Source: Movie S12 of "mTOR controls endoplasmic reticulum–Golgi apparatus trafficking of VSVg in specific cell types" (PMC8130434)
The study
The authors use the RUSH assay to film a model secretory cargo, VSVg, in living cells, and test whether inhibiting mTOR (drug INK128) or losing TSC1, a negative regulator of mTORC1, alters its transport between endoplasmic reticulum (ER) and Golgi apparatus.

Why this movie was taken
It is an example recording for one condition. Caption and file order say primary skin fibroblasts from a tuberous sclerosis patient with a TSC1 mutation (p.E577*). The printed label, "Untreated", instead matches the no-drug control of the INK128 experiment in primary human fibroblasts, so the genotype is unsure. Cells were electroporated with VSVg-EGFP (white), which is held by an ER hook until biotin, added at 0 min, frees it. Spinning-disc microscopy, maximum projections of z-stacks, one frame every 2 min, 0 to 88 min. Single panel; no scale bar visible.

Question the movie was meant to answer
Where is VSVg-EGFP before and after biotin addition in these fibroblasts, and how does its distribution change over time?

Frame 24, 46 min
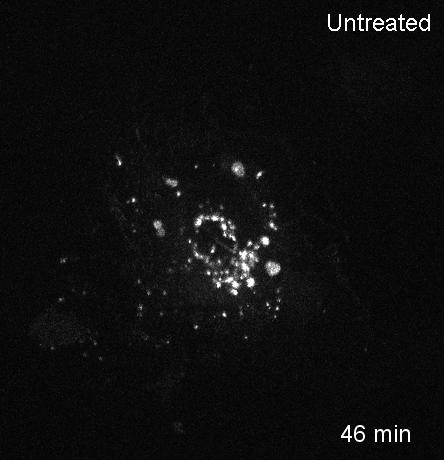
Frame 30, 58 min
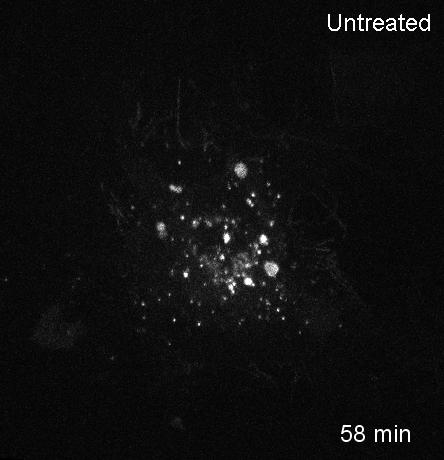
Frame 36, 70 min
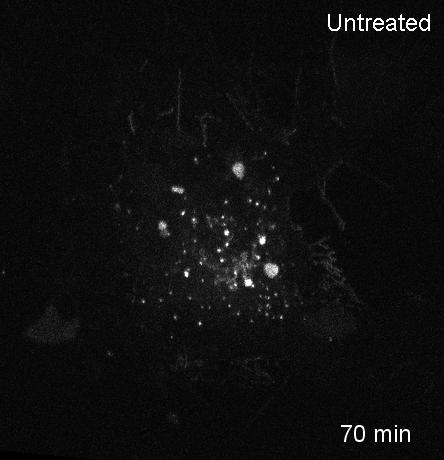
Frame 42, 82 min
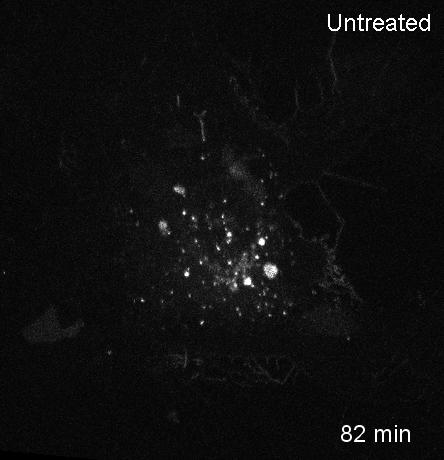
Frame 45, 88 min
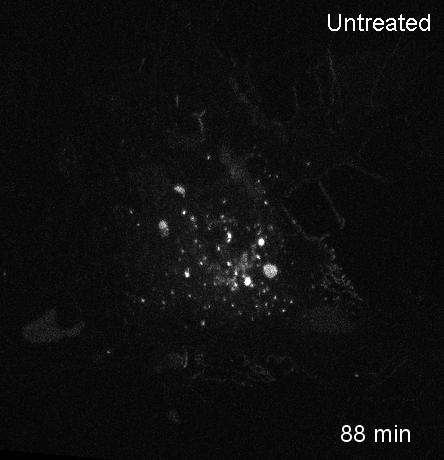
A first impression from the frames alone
One cargo store stays closed for over an hour, tapers, then opens within a few minutes. Seen: the body survives the main release wave and becomes teardrop-shaped, with its point toward the nuclear side, by about 70-74 min. It gains a halo at 76 min and is a faint streak by 80-82 min. The streak runs mainly in the direction of the taper, while neighbouring bodies stay bright. Inference: the slow step is probably a threshold event, such as loss of the last cross-links or reconnection to ER, followed by rapid spreading. The taper may be the exit point. Gradual leakage or bleaching would not give this sequence. Rupture of a separate organelle remains possible.

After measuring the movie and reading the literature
One cargo store opens an hour late
In one skin cell, one of 14 tracked stores of a membrane protein kept a constant brightness until about 75 minutes after the release signal, long after eight others had emptied, and then emptied within minutes into a flat patch on both sides of it.

First, the limits. The abrupt late opening is one event: 1 of 14 tracked bodies in one cell. The tests that would settle its cause (ER, hook and lysosome markers, photobleaching, biotin dose, more cells) cannot be run on these files, and none of the five other movies opened shows comparable bodies. The likely companion fibroblast file was beyond the limit.

Before biotin, this fibroblast holds VSVg-EGFP in a nuclear-envelope ring and many dense bodies. The paper noticed such structures, could not identify them, and wrote that they disappear before cargo reaches the Golgi. In this cell, the Untreated example of Fig. 3a, that fails for 4 of the 12 bodies that could be scored.

The late event itself is real. The upper body can be followed from frame 1. From 48 to 74 min its integrated intensity stays constant within 2.4% (slope p = 0.82); it then loses 24% in two minutes and 75% by 88 min, half-time 3.8 min. Nearby bodies stay bright, almost no pixels are saturated and signal appears around it, which argues against bleaching, clipping and focus loss.

Two details need correcting. The teardrop is slight and within earlier shape scatter; similar skew at 30-34 min led to nothing. The streak is not one-way: its lobes point to 48 and -126 degrees and lie on a patch faintly visible beforehand. The taper should not be read as an exit point.

Nor is the event a separate kind. Eight bodies turned from compact to faint patch at about 9-22 min; three persist to 88 min. Other measurements limit a threshold reading: the three survivors fade partly, at least one early body dims gradually, patches beside the target creep up before it opens, and only about a quarter of its lost signal is recovered locally. Strict all-or-none release is therefore not claimed beyond the target.

The cause is inferred. Streptavidin hooks and trimeric VSVg are multivalent (established knowledge), and bodies remain without biotin (Fig. 3d), so I favour, at about 60%, a cross-linked ER store that loosens and drains into adjoining ER. Reopening of a closed neck would look the same. Rupture of another organelle is less likely, because the patch stays bounded for at least 12 min, but is not excluded.

The nearest opened papers are the source itself and work on reversible, ER-connected OSER bodies (PMC8430881). What remains new is the timing of a single store: a caveat for RUSH timing in this kind of cell, resting on one event.

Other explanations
(1) Reopening of a narrow neck, or reconnection of a pinched-off store to ER. For: flat plateau then fast loss. Against: a faint patch already adjoined the body. About 18%; would look the same as a cross-link threshold here. (2) Rupture of a lysosome, autophagosome or ER-phagy body. Against: bounded two-lobed patch for at least 12 min, and similar residual patches left by early bodies. No marker excludes it. About 12%. (3) Focus loss or leaving the imaged depth. Against: neighbours keep brightness, local signal rises, and these are z-projections. About 4%. (4) Bleaching. Against: flat before, neighbours stable. About 1%. (5) Directed exit at the tapered tip. Against: taper is within earlier shape scatter and spread goes both ways. About 5%.

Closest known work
Nearest opened: PMC8130434 (source), which reports these large structures and their disappearance after biotin. Left as new: one store's long flat wait, its collapse within minutes, and that 4 of 12 scorable bodies outlast cargo arrival in the Golgi. PMC8430881 (opened at passages): HMGR-induced OSER bodies in plants are reversible and dynamically connected to the ER network; loss followed falling expression over days, with no release signal or single-store timing. PMC12708715 (opened at passages): biotin methyl ester makes RUSH release prompt and uniform in all cells; concerns differences between cells, not stores in one cell. PMC8524724 (TANGO1, search hit, not opened): probably the cited McCaughey work; unchecked, so packaging buds remain possible. PMC2737311 (calnexin OSER arrays, not opened). Searches found no report of single RUSH stores opening at different times, but the search covers only titles and abstracts of open papers.

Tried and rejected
Gradual leak of the target before 76 min: body flat, slope p = 0.82, though adjacent patches creep up. Saturation hiding a decline: almost no saturated pixels. Taper predicting exit: shape skew within earlier scatter. One-way streak: two nearly opposite lobes. Full local recovery of lost signal: only about a quarter. Strict all-or-none opening of all stores: rejected, since survivors fade partly and at least one early body dims gradually. Repeat in other movies: no comparable fibroblast movie reached. Some tracks in a check jump to neighbours after collapse; those later values were ignored.

